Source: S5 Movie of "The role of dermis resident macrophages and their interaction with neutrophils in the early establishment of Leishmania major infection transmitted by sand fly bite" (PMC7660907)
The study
The authors let infected sand flies (Phlebotomus duboscqi) bite the ears of mice, then use flow cytometry and intravital microscopy to examine which skin phagocytes carry the parasite L. major in the first hours and days.

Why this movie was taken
It is a close-up of cells in the ear dermis of a living, anaesthetised LysM-GFP mouse, 24 h after the bite. Green: neutrophils (LysM-GFP). White/grey: dermal tissue-resident macrophages (TRMs), labelled with injected Manocept, which binds the mannose receptor. Red: RFP-expressing L. major (Ryan strain). Confocal imaging, one small central field; the grey and black areas around it are empty. The printed clock runs from 0:00:00 to about 0:07:32, counted from the start of the clip. The methods give one z-stack every 45 s, but the exact interval here is not stated. Scale bar 5 µm. The matching figure also has 3D surface reconstructions; whether the movie includes them is unsure.

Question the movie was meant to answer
Where is the parasite relative to the neutrophil and the dermal macrophages, and does this change over time?

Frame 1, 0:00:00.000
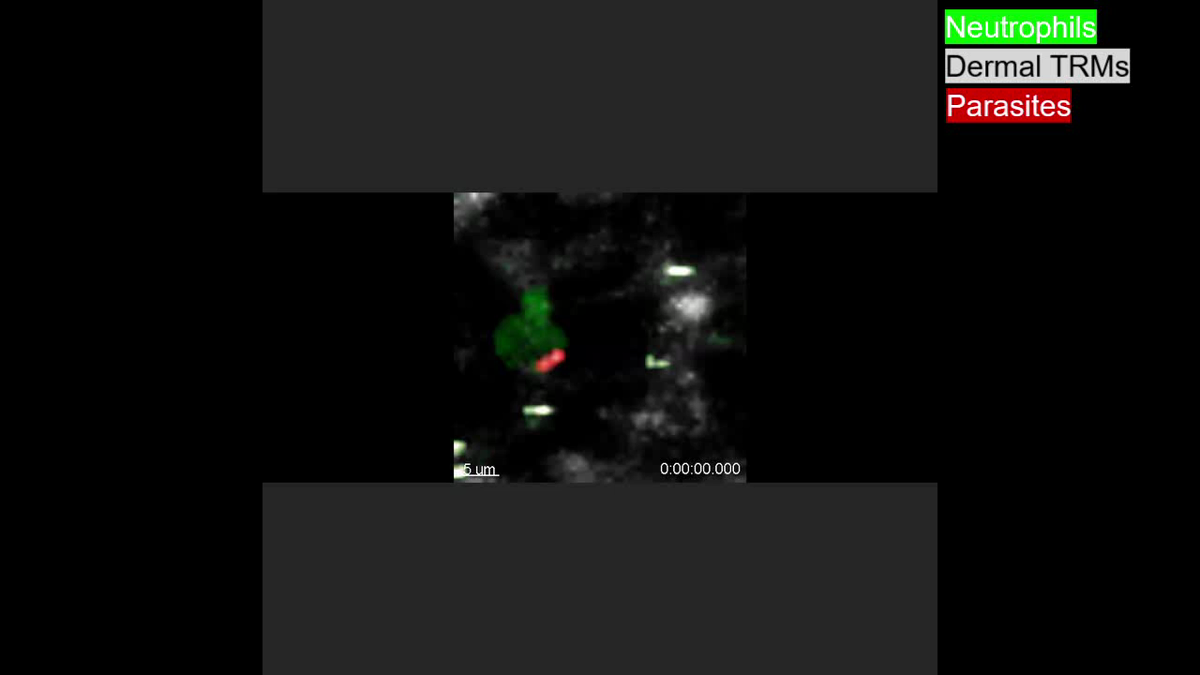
Twenty-four hours after an infected sand fly bit this skin, one neutrophil carries or touches a single L. major parasite among resident dermal macrophages. A bite wounds the dermis and deposits promastigotes, and in earlier studies neutrophils swarm to such sites within hours and engulf many of them. Neutrophils are short-lived, whereas dermal TRMs are long-lived scavengers whose mannose receptor binds Manocept, and they can take up parasites directly or engulf infected, dying neutrophils. The clip asks whether this parasite stays with the neutrophil or ends up with a macrophage.

The LysM-GFP cell has a rounded body about 10 µm across and a blunt extension, so it is probably polarised, though one frame cannot show that it is crawling. The parasite, a rod some 4–5 µm long, lies at the rim of the body, on the side away from the extension. It could be inside near the membrane, bound outside or only overlapping in projection. The extension reaches a faint Manocept-positive area, possibly a macrophage process, while stronger patches lie several micrometres away, with no parasite signal on them. The small sharp bodies bright in both channels are probably autofluorescence, not cells. For now, the parasite is associated with the neutrophil.

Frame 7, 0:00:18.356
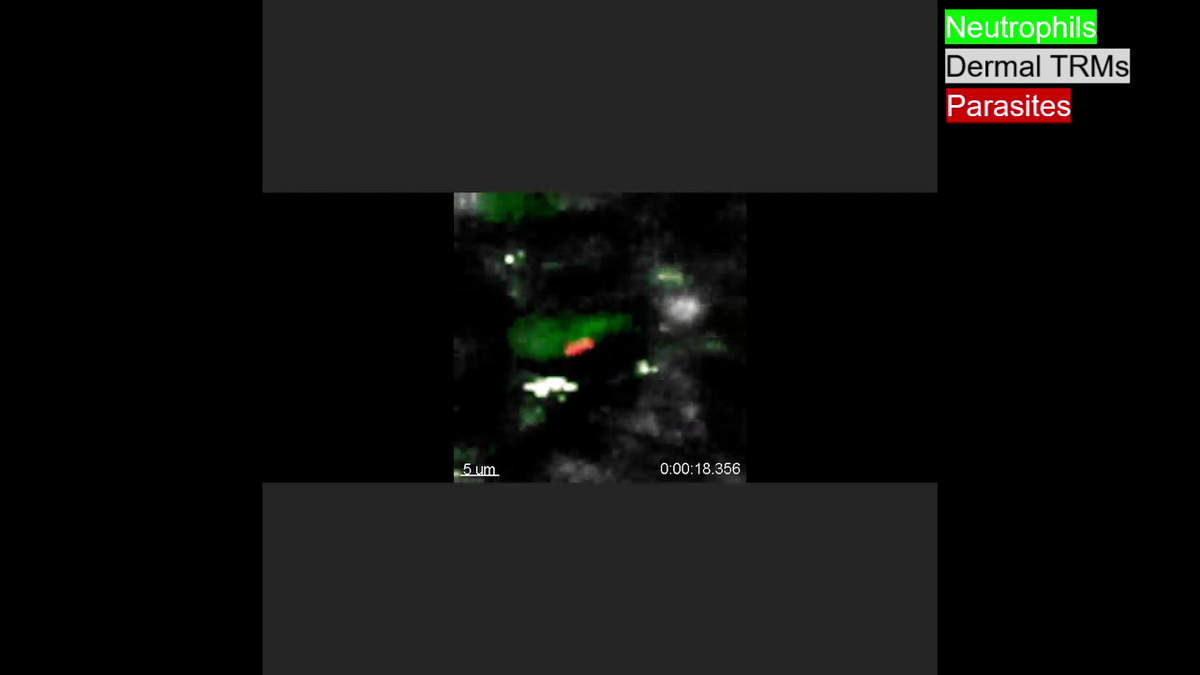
The neutrophil is repolarising and carrying the parasite with it. Its first extension is gone, and by 9 s a new one has formed about 90° away, stretching the cell to nearly 20 µm and pointing at the strongest Manocept-positive patch. The tip stops a few micrometres short and pulls back slightly by 18 s, so no contact is visible and this may be probing rather than attraction to the macrophage. In crawling neutrophils, Rac-driven actin assembly pushes out the new front while myosin retracts the old one; that is probably what happens here. The change is fast for a neutrophil on the printed clock, so I would not calculate a speed.

The parasite shifts about 4 µm the same way, still rod-shaped and along the cell's edge. Moving together makes chance overlap less likely and favours uptake or firm attachment, without distinguishing them. The macrophage signal stays largely in place, as expected of resident cells, while a second LysM-GFP cell, probably another neutrophil, enters at the field's edge.

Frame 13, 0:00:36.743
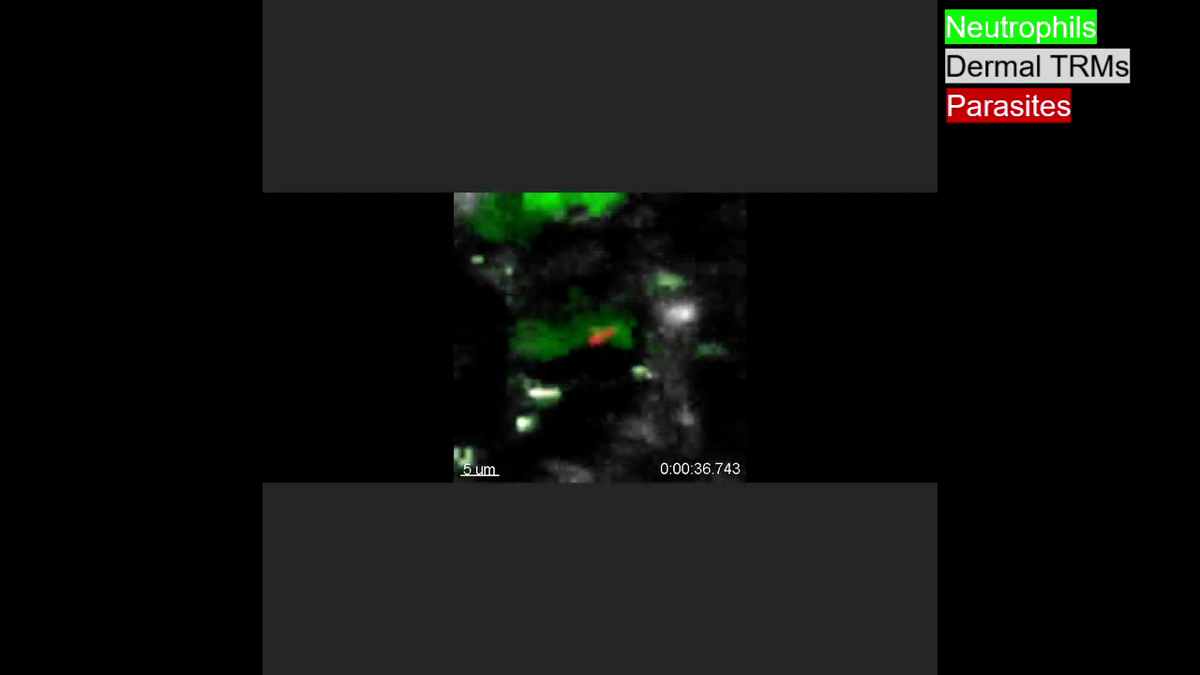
The neutrophil is moving its contents into the new extension, and the parasite goes with them. Its rear stays nearly still while the thin tip, slightly withdrawn at 27 s, becomes a broad, blunt front by 37 s, probably as contraction pushes cytoplasm forward. A small side protrusion also appears, so the cell may still be probing.

The parasite's shift of about 3 µm comes after 27 s. It ends in the front half, with GFP around it rather than at the cell's edge. This favours a phagosome carried by the cytoplasm, but a parasite attached above or below would look the same in projection. The front remains a few micrometres from the strongest Manocept-positive patch, so there is no sign of transfer to a macrophage.

A LysM-GFP cell about twice as bright as the carrier joins the dim one at the field's edge, while that dim one matches the carrier. The LysM-GFP reporter labels monocytes as well as neutrophils (PMC5865173), so the carrier might be a monocyte, but a neutrophil lying deeper or holding less GFP would look the same.

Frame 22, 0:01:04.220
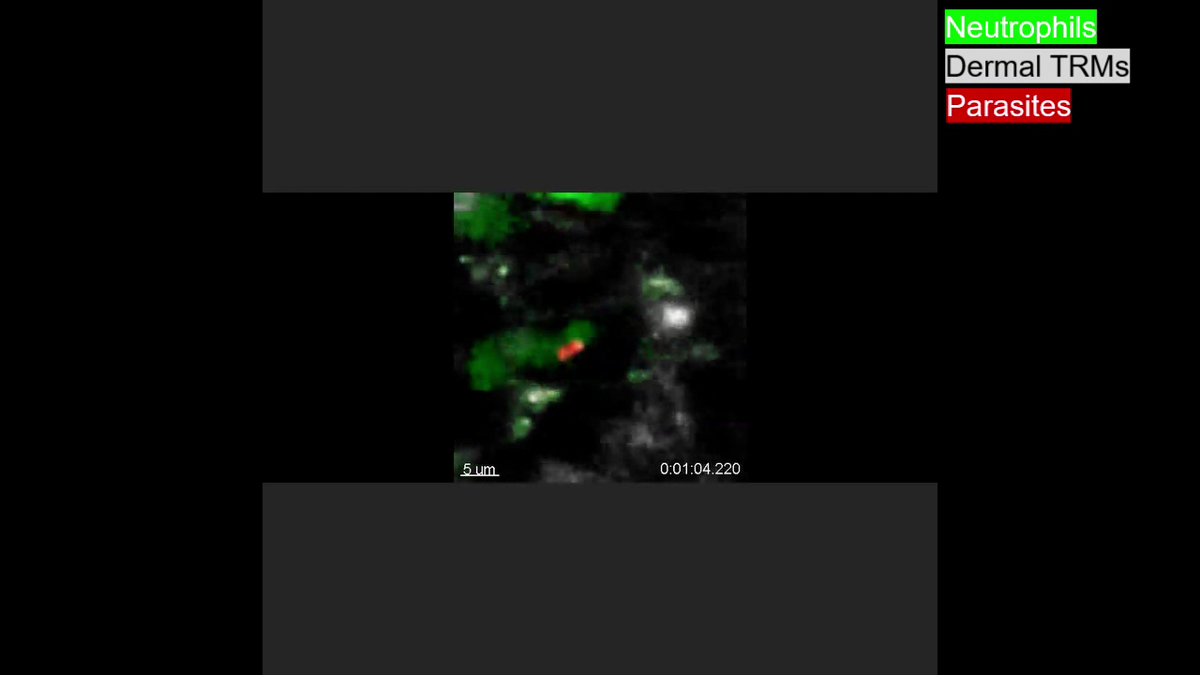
The carrier cell gives up its advance toward the macrophage and backs away, pulling the parasite with it. By 46 s the front has withdrawn and the small side protrusion has swollen into a rounded knob about 4 µm wide; by 55 s that knob is gone and another lobe projects from the opposite side. By 64 s the former rear has pushed out about 5 µm, away from the strongest Manocept-positive patch. Competing protrusions, probably built by short-lived actin assembly, are typical of a cell searching without a fixed direction.

The parasite barely moves while the front withdraws, then shifts back about 4 µm, at what is now probably the trailing end. Following the cell through a reversal strengthens the case for uptake or firm attachment. However, it lies at the cell's rim again, so its central position at 37 s is weaker evidence for a phagosome than I suggested. The gap to the patch has roughly doubled, and no macrophage transfer is visible.

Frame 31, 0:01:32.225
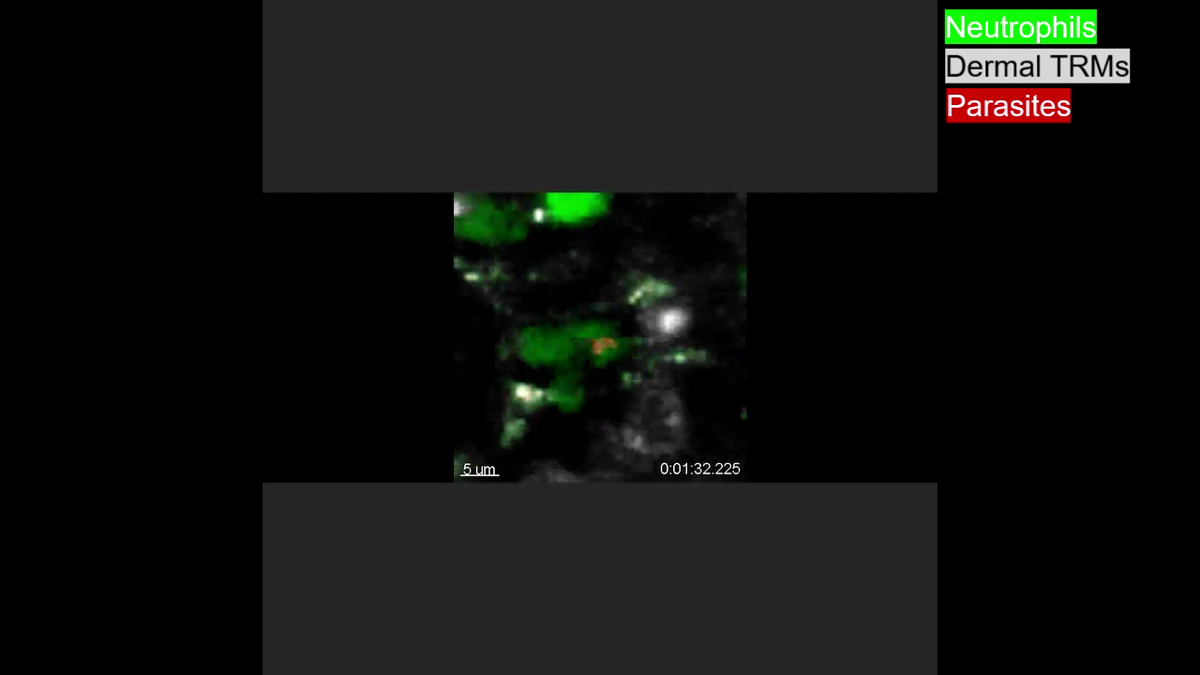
The carrier cell reverses again, so the retreat in my last note was only temporary. By 74 s its former rear has pulled in about 6 µm, and faint GFP lobes reach toward the macrophage area. By 83 s they are gone and the body has slipped back, while a lobe has appeared below it. By 92 s the front is out again, with the lower lobe still present and apparently joined to the body. Rapidly competing protrusions, probably actin-driven, suggest local searching or squeezing between matrix fibres rather than directed migration.

The parasite follows each swing, moving about 4 µm forward, 3 µm back and nearly 4 µm forward, which makes firm attachment or uptake likelier. It turns more upright and sits at the cell's edge at 83 s, then has GFP around it at 92 s, so its depth remains unresolved. Its dimmer, broken outline could come from tilt or motion during scanning, so it does not show killing. The Manocept-positive patch stays put, and the parasite remains several micrometres from it, with no transfer visible.

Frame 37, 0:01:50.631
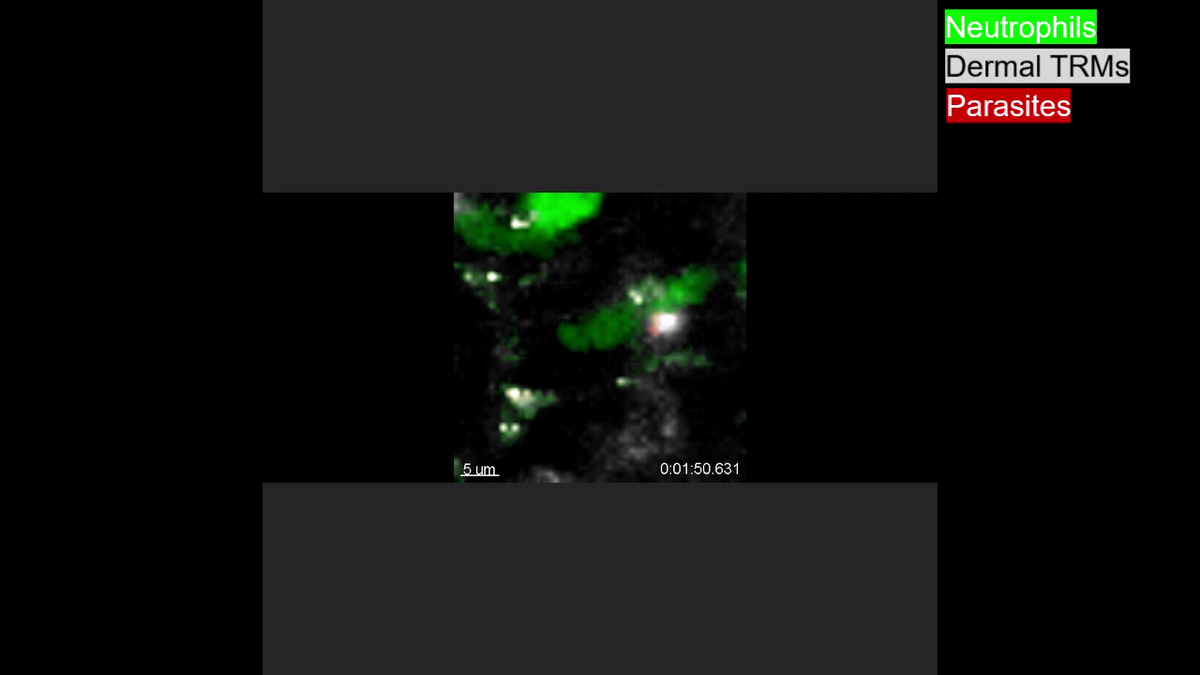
The carrier cell pushes a long extension past the macrophage, bringing the parasite against the macrophage for the first time. By 101 s a new front has advanced some 6–9 µm beside the brightest Manocept-positive patch, and by 111 s the lower lobe is gone, the rear has followed by about 5 µm and the cell is a strand over 20 µm long. For these 18 s one front has probably outcompeted the others, with rear contraction pulling the body through a narrow space. Whether this is lasting migration or another probe cannot be told from two steps.

The parasite advances 3–4 µm in each step and ends overlapping the patch's near edge, with little GFP around it. It could be pinned between the two cells, being captured by the macrophage, still on the carrier's flank, or merely overlapping at another depth. Its paler signal is RFP mixed with bright Manocept, so the two overlap in projection. Contact is now plausible, but transfer is unproven; the test is whether the parasite stays when the carrier moves on.

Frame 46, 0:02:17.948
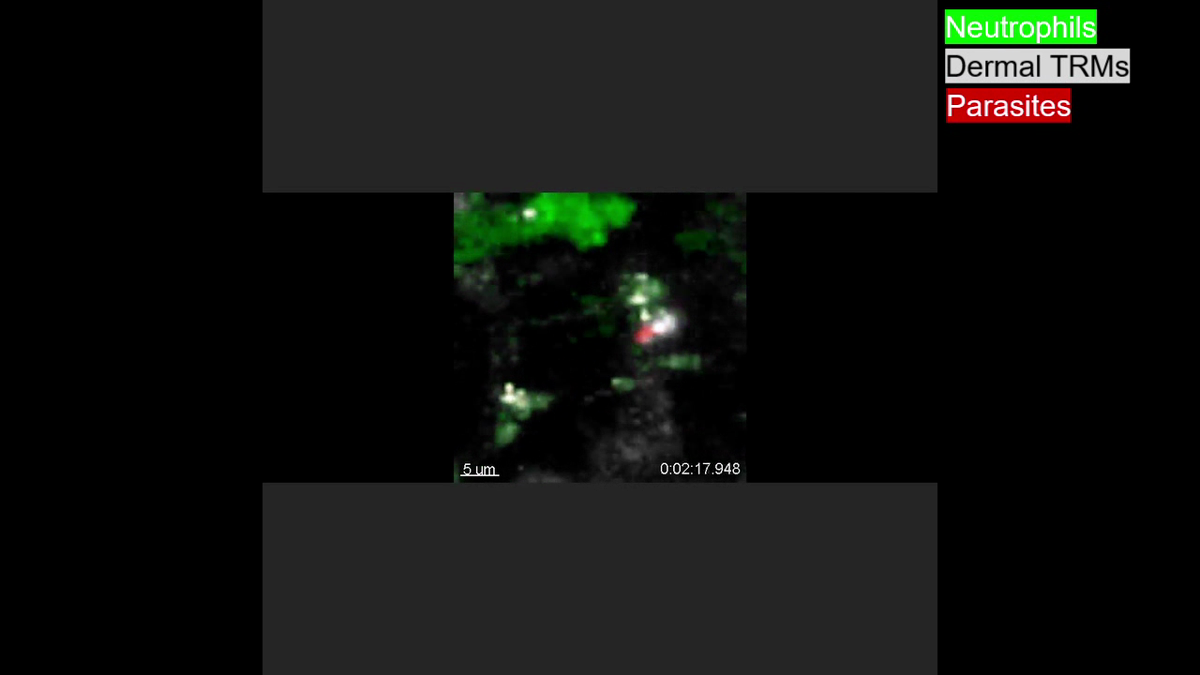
The carrier parts from the parasite, at least in the imaged volume, and the parasite stays beside the macrophage. By 120 s the front has pulled back about 5 µm, and by 129 s the cell is a shorter, broader body, lobed around the bright Manocept-positive patch. By 138 s nearly all its GFP is gone, leaving faint traces, while the patch remains. Fixed structures around it keep their brightness, so the tissue has not simply gone out of focus; the cell probably squeezed into deeper or shallower dermis. Lysis with GFP loss is possible, but no clear fragmentation is visible. A faint GFP body beyond the macrophage is already present at 129 s, while the carrier is still there, so it is another cell.

The parasite shifts only 1–2 µm and now shows clearly as a short rod. Separation argues against a stable phagosome in the carrier and favours loose attachment or release; chance overlap is possible but fits the earlier shared movement poorly. Its RFP now sits against the patch rather than within it, with weaker Manocept signal along its sides, so macrophage capture is plausible but engulfment is unproven. Meanwhile the bright LysM-GFP group extends lobes toward this site.

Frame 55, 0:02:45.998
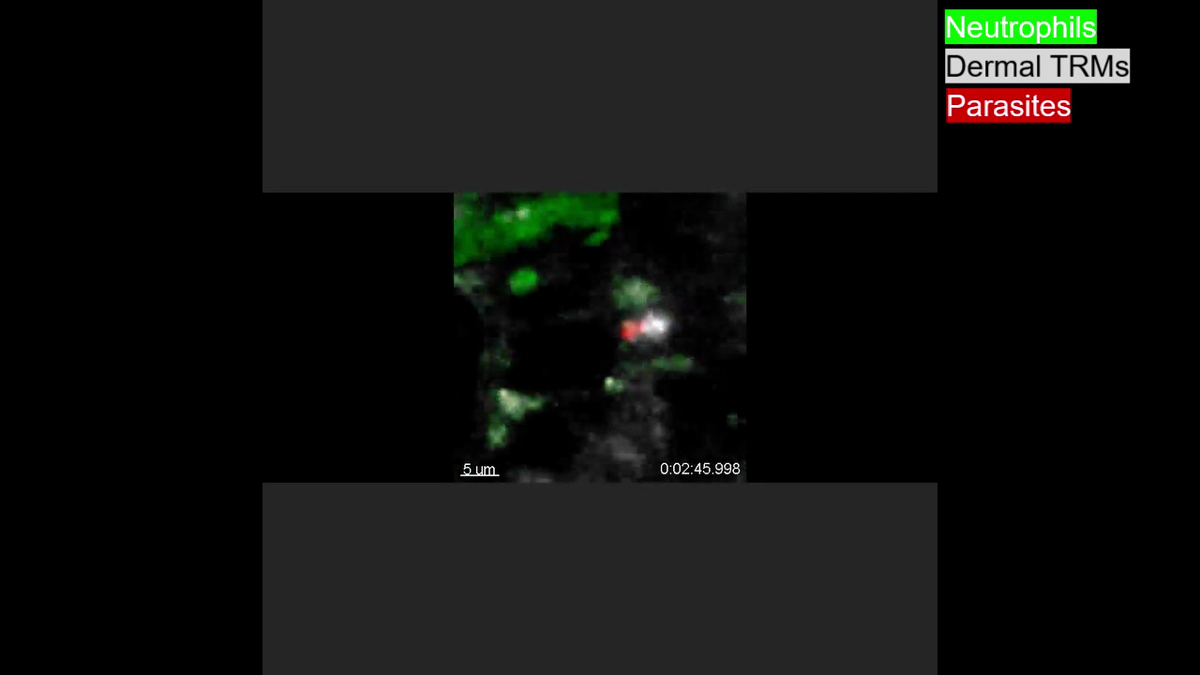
The parasite stays beside the macrophage after its carrier has gone, so it passes the test I set: it did not leave with the LysM-GFP cell. For about 28 s the RFP signal abuts the bright Manocept-positive patch with no carrier GFP around it. The patch and nearby fixed structures shift together by about 0.7 µm, which is tissue drift, but the parasite's visible signal shifts about 1.7 µm and so moves roughly 1 µm out from the patch. More of it shows than at 138 s, about 3.5 µm long against 3, probably because less lies over the bright patch; this is not a change of form. The patch does not enclose the parasite, but weaker Manocept signal lies along both of its sides, in a dim area that was there before it arrived. That could be the flank of a larger macrophage. Receptor binding, early engulfment, or lodging in matrix beside the cell would each hold it there.

The bright LysM-GFP group pushes a lobe sideways at 147 s, then withdraws it by 156 s, so its advance toward this site was not sustained. A rounded GFP body 3–4 µm wide appears beside the group by 156 s, probably a protrusion crossing the imaged depth or a shed fragment, being small for a whole neutrophil.

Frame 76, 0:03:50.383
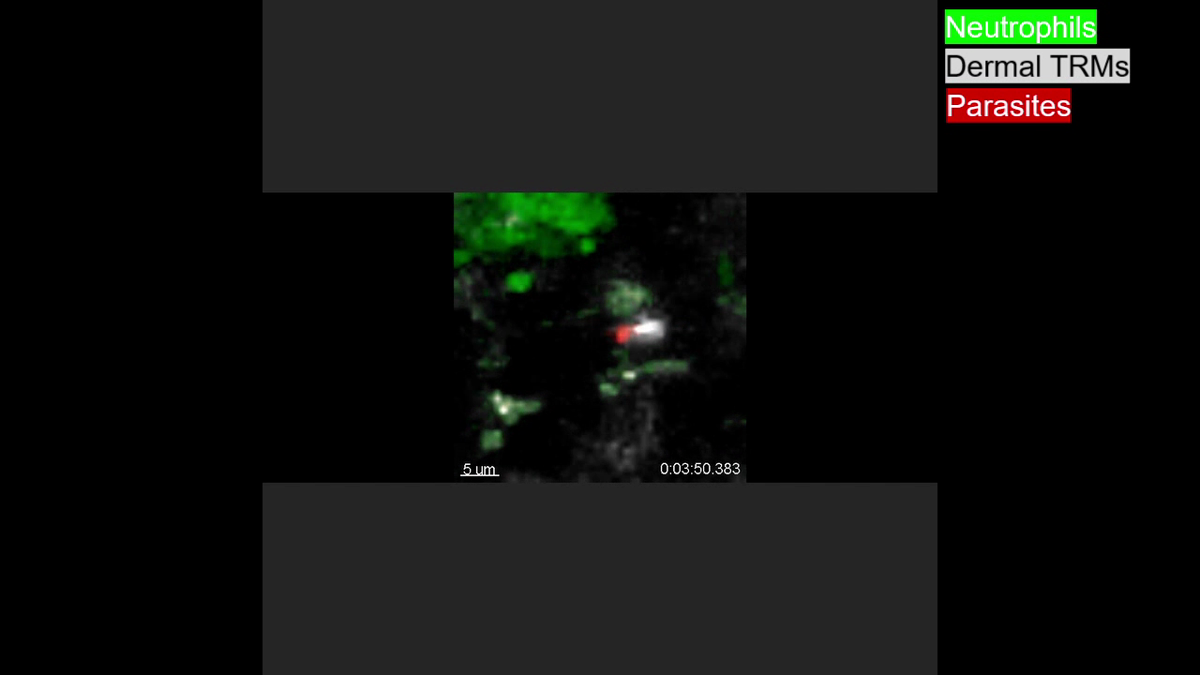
The parasite remains held beside the dermal macrophage, and nothing in this minute shows it being drawn further in. Its RFP signal has now abutted the bright Manocept-positive patch for about 90 s without carrier GFP around it, and both move only about 1 µm along with neighbouring structures, so this is still tissue drift. Persistent contact favours adhesion, perhaps through macrophage receptors, though trapping in matrix remains possible. The patch changes outline slightly and ends as a short bar touching the parasite. Weaker Manocept signal still flanks the parasite on both sides but fades toward its far end, so no closed cup can be seen; the parasite could lie in a fold, or already within a dimly labelled part of the macrophage.

The bright LysM-GFP group pushes another lobe toward this site by 203 s and withdraws it by 221 s, so its neutrophils probe without reaching the parasite. A second small GFP body, under 3 µm wide and earlier only a nub on the group's edge, stands apart as the lobe withdraws. The first small body stays rounded and in place, which makes a shed fragment likelier than the moving protrusion I suggested, although an anchored process would look similar. Faint GFP beyond the macrophage by 230 s may be another cell entering the imaged depth.

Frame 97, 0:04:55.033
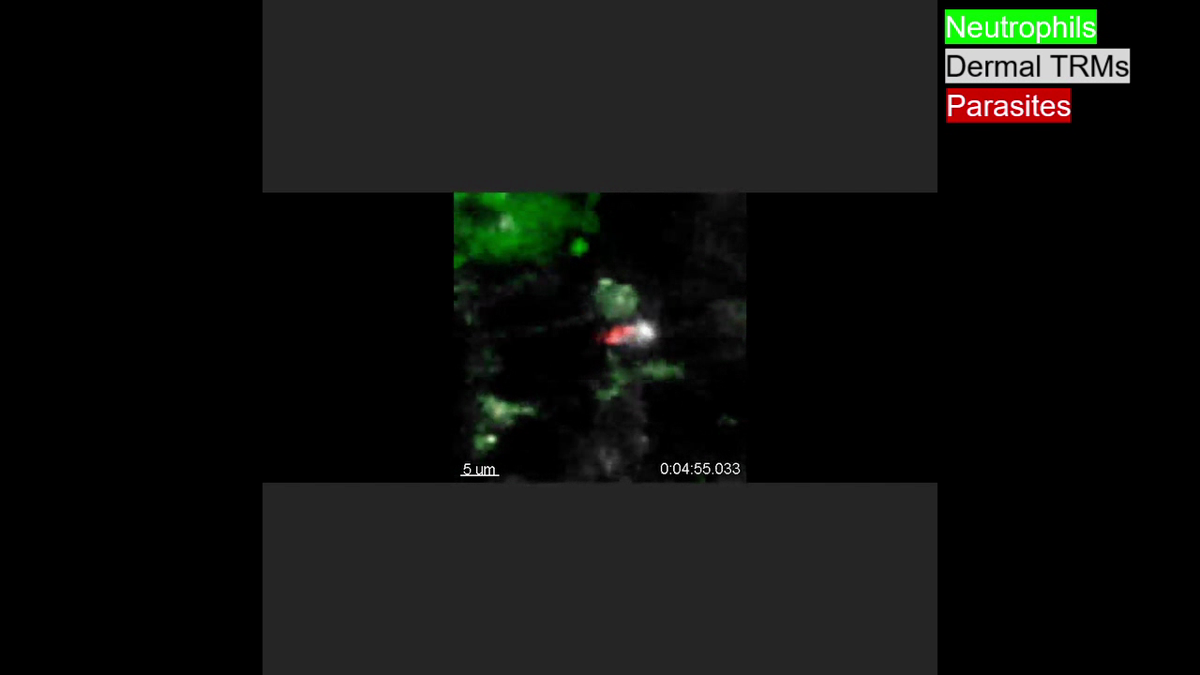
The parasite stays against the dermal macrophage, now for over two minutes without carrier GFP around it, so a stable association is more likely than a passing touch. From about 249 to 277 s the bright Manocept-positive patch lies along part of the parasite's edge, but by 295 s it is a slightly dimmer, rounder spot at one end. Weaker Manocept signal still borders the parasite on both sides and thins at its far end; no closed cup is visible, so adhesion, early capture and matrix trapping all remain possible. The RFP signal lengthens by 1–2 µm after 267 s, its far tip extending away from the patch. A rigid rod tilting into the imaging plane would do this, so it shows neither escape nor a change of form.

The bright LysM-GFP group sends out a faint lobe around 258–277 s and withdraws it by 295 s, again without contact. The first small GFP body fades and is gone by 258 s without moving back toward the group, so a fragment leaving the imaged depth or being cleared fits better than a sideways retraction, though a process withdrawn in depth would look the same. The second small body persists at the group's edge. The faint GFP beyond the macrophage also disappears, so no new neutrophil has arrived there.

